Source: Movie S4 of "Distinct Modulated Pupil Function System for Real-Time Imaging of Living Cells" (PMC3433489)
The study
The authors build a microscope attachment (DiMPS) that places programmable masks in the detection light path, and try it on beads and cells. In one mode, siDiMPS, two images taken at once through different masks are subtracted from each other.

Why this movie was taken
It tests siDiMPS inside living cells. Mouse embryonic fibroblasts express GFP-LC3, which labels autophagosomes; according to the text, cells were starved for 30 min at 37°C to induce autophagy and observed at 25°C. Grey frames are conventional fluorescence; yellow frames are siDiMPS. Yellow is a display colour, not a second marker. Single panel, 6 frames. Exposure 30.28 ms; each image averages 10 or more acquisitions (total frame rate 3 Hz). Pixel size 43.2 nm, so the frame is about 22 × 11 µm if not rescaled. No clock or scale bar is visible in the two frames checked. It is not stated how the frames are ordered or whether all show the same field, so they may not be a continuous time series.

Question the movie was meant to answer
How do GFP-LC3-labelled organelles in a living cell look with conventional imaging and with siDiMPS, and do the two differ?

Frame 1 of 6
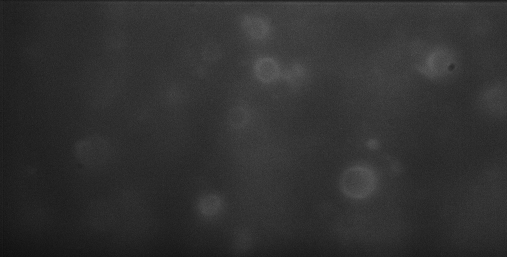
Starved mouse fibroblasts are recycling their own cytoplasm, and this conventional fluorescence frame catches the compartments involved. From other work, nutrient loss shuts down mTORC1 and releases the ULK1 complex, so a cup-shaped membrane grows around cytoplasm and closes into a double-membraned autophagosome. Cytosolic LC3 is meanwhile joined to phosphatidylethanolamine and anchored in that membrane. The autophagosome then fuses with lysosomes, whose acid and proteases quench GFP on the inner membrane and digest the cargo.

Here GFP-LC3 already marks several round organelles. The clearest have a bright rim around a dimmer interior, as expected for LC3 on the membrane of a closed vesicle. At the stated scale they measure roughly 1 to 1.5 µm, within or slightly above the usual autophagosome range. Smaller spots could be younger structures or vesicles too small to show a lumen. One ring touches a fainter neighbour, but a single frame cannot distinguish docking or fusion from overlap. LC3 on swollen endolysosomes could also form such rings.

The surrounding haze probably combines unconjugated cytosolic GFP-LC3 with light from organelles above and below focus, which also blurs many vesicles. The experiment asks whether siDiMPS subtraction separates LC3-coated membrane from this haze more clearly.

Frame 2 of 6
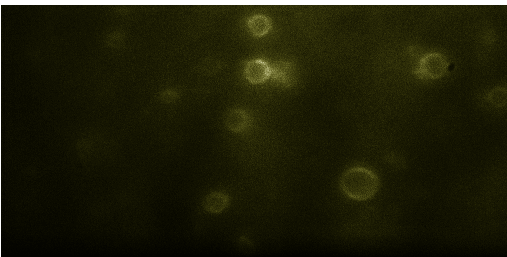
The LC3-coated organelles are moving independently in the cytoplasm. Between frames most shift by less than about 0.4 µm and in different directions, while the largest ring barely moves, so drift of the whole cell or stage is not enough to explain it. Likely causes are confined diffusion, cytoskeletal jostling or short motor-driven steps on microtubules; with the interval unknown, speed cannot separate these.

The ring and its fainter neighbour move the same way, and the neighbour moves farther (roughly 0.5 to 0.6 µm against 0.4 µm), so their centres come about 0.2 µm closer. They have not visibly merged. Tethering or docking could hold them together, but another ring about 7 µm away shifts by a similar distance in the same direction, so shared motion is weak evidence for it; local cytoplasmic flow or chance would also fit. The small spot above the largest ring is no longer visible, probably because it left focus or was suppressed by the subtraction; degradation cannot be inferred.

Two vesicles that looked nearly filled now show rims, consistent with LC3 on a membrane around a lumen. This frame is siDiMPS, so the sharper rims and darker cytosol need not mean more LC3 recruitment.

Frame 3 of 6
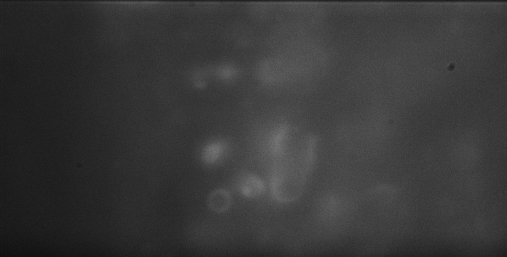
The fibroblast cytoplasm here holds a different set of LC3-positive organelles. Almost none of the earlier rings can be matched, so this is probably another field, cell or focal depth rather than autophagosome turnover. One roughly 1 µm ring lies close to an earlier one, but that alone does not establish identity.

The most distinctive organelle is an elongated, U-shaped LC3 outline, roughly 2 by 3.5 µm, with two arms joined at one end and no clear rim at the other. It could be a phagophore, the LC3-coated cup that extends around cytoplasm before sealing. However, it is large for one, and a closed vesicle tilted out of focus, a deformed endolysosome or overlapping vesicles would look similar. Closure cannot be judged from one frame.

A compact, uneven body lies close beside it, perhaps clustered vesicles. This frame is conventional fluorescence, so the stronger haze need not mean more free cytosolic LC3.

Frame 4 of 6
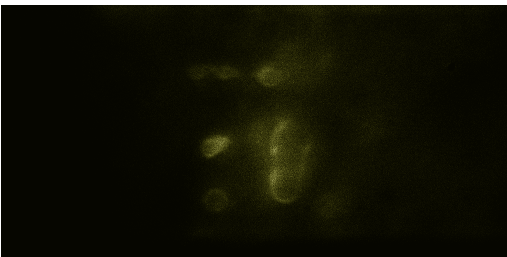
The fibroblast's large LC3-lined compartment stays in place at its rounded end and strong arm, but its weaker arm now lies about 0.2 to 0.3 µm closer to the strong one along much of its length. This could be bending of a flexible membrane, a tilt or focus change that shows a different section, or movement of a separate overlapping vesicle, so it no longer clearly favours a single rigid organelle. Its LC3 signal is uneven: strongest in two patches along one arm, intermediate round the end and weak along the other arm. A phagophore still growing could look like this, but so could a tilted closed autophagosome or an LC3-decorated endolysosome, and no sealing is visible.

The small ring and the bright body above it move roughly 0.2 to 0.3 µm in different directions, again more like local jostling or short transport steps than whole-cell drift. The compact body beside the large outline has all but vanished, although an equally bright body nearby persists, so subtraction alone is an unlikely cause. It probably left focus; fusion with its neighbour is possible but was not seen.

A vesicle lost in haze earlier now shows a rim, most likely because siDiMPS subtraction removes blur rather than because LC3 was newly recruited.

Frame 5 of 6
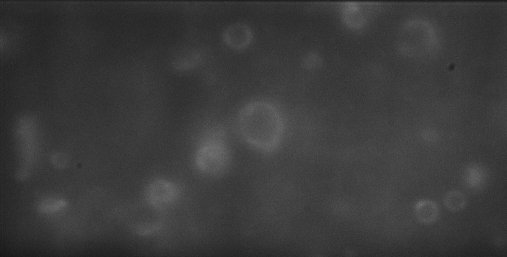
The cytoplasm in this view carries a larger and more varied population of LC3-coated organelles. None can be matched confidently to the previous frame and the large U-shaped outline is absent, so this is probably a new field, cell or focal depth, not a burst of autophagosome formation.

The largest central organelle has an apparently complete LC3 rim, about 2 by 2.3 µm, so it looks more like a closed compartment than the U-shaped one did. A cup cut across its axis could look the same, however, and its size also allows an amphisome or LC3-decorated endolysosome. Its interior is dimmer than the rim but clearly brighter than the surrounding cytosol, which could reflect enclosed GFP-LC3 or blur from membrane above and below.

Two rings of about 1 µm lie close together without touching, so fusion is not evident; one carries a bright LC3 patch on its rim, perhaps a small vesicle lying against it or locally denser LC3. At the opposite edge of the view lies an elongated, slightly curved body about 2.5 to 3 µm long, which could be a phagophore seen edge-on, a tubular endolysosome or a row of vesicles. Filled-looking bodies elsewhere are probably vesicles outside focus or clusters, whose lumens this conventional image cannot resolve.

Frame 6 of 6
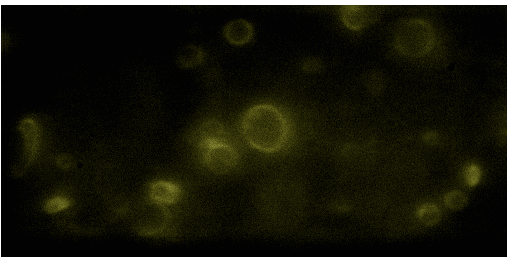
The same population of LC3-coated organelles persists in the fibroblast, with most shifting by no more than about 0.3 µm. Organelles across one half of the view, including the large ring, share a sideways shift of about 0.1 to 0.25 µm, while those in the other half stay or move slightly back. Part of the cytoplasm may therefore be moving together, by flow or mild contraction, with local jostling or short transport steps added; whole-cell drift does not fit, because the upper ring and a faint body about 3 µm away move in opposite directions.

The filled-looking body beside the large ring now appears as a rimmed vesicle pressed against a fainter one, supporting the earlier cluster interpretation. LC3 signal is strongest where they meet, probably because two coated membranes overlap there; tethering is possible, but fusion is not visible. The two separate rings also remain unfused. The elongated body at the edge now looks comma-shaped, broad and brightly rimmed at one end and tapering at the other, with a faint round body at its tip. A bent phagophore or a tubular endolysosome would both fit.

The large organelle keeps its continuous rim and its size. Its interior remains brighter than much of the cytosol, consistent with enclosed GFP-LC3 that acid has not fully quenched, or with residual membrane blur. The clearer outlines reveal vesicle architecture rather than establish new LC3 recruitment.

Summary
Starved fibroblasts recycle cytoplasm by enclosing it in LC3-coated autophagosomes that later fuse with lysosomes. That pathway is known from other work; the movie shows its LC3-positive organelles, but not their formation, sealing, fusion or degradation. With no clock, events can be placed only by frame, and the six frames look like three views, each shown conventionally and then by siDiMPS.

In frames 1–2, rings of about 1–1.6 µm mostly shift by less than about 0.4 µm in different directions, while a ring and its fainter neighbour move the same way and come slightly closer. In frames 3–4, a large U-shaped, unevenly labelled compartment keeps its base and strong arm in place, but its weak arm lies 0.2–0.3 µm further in; smaller organelles shift around it. In frames 5–6, a varied population includes a continuous ring about 2.2 µm across, a pair of vesicles pressed together and an elongated, comma-shaped body. Much of one half of that view shifts together by 0.1–0.25 µm.

The motion fits confined jostling or short transport steps, with some shared local movement of cytoplasm in frames 5–6. Changes between views probably reflect a new field, cell or focal depth, not organelle turnover.

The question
The movie answers this partly. Conventional frames 1, 3 and 5 show LC3-positive organelles as rings or filled-looking bodies in haze from free GFP-LC3 and out-of-focus light. siDiMPS frames 2, 4 and 6 show the same kinds of organelles with darker cytosol and often clearer rims. The gain is largest in frames 1–2, where the lumen stands out more against the rim in all six rings compared, and in the pressed pair of frame 6, which looked like one filled body in frame 5. It is not universal: the small ring of frames 3–4 and the two small neighbouring rings of frames 5–6 gain no lumen contrast, perhaps because they moved in depth. Outer ring sizes are nearly the same in both modes. Some haze remains in places, a small spot in frame 1 is missing in frame 2, and more than a quarter of the view sits at the darkest display level in frames 4 and 6, so dim organelles or cytosol could be hidden. Because organelles moved between paired frames, focus changes contribute too, and resolution gain cannot be measured here.

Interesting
1. The U-shaped compartment (frames 3–4) has strong, patchy LC3 along one arm and weak LC3 along the other, and the gap between the arms narrows. It could be a flexible open phagophore, but a tilted closed organelle or overlapping vesicles are as plausible; confidence is low. Other work in starved fibroblasts finds that unclosed structures carry ATG5 and lack syntaxin 17, which arrives on mature autophagosomes (PMC11152571). Z-stacks with both markers, or correlative electron microscopy, would test this, and also the comma-shaped body of frame 6.

2. Three rings have outer diameters of about 1.6–2.3 µm, or roughly 1.2–1.8 µm between rim peaks, large for starvation autophagosomes if the stated scale holds. Some could be amphisomes or endolysosomes carrying LC3 on a single membrane. I am moderately confident that size alone cannot identify them. LAMP1 and acidity markers, plus cells lacking FIP200, would help separate these possibilities: V-ATPase-driven LC3 conjugation to single membranes bypasses the ULK complex that starts canonical autophagy (PMC11361636).

3. A ring and its neighbour stay close and draw nearer in frames 1–2, and another pair is resolved in frame 6. They may be tethered before fusion; confidence is low for both, because a distant ring moved like the first pair and the second is resolved in only one frame. Timed two-colour imaging with lysosomes, with and without syntaxin 17 and YKT6 depletion, would show whether contacts persist and lead to fusion; the two act independently in starved HeLa cells (PMC10968809).

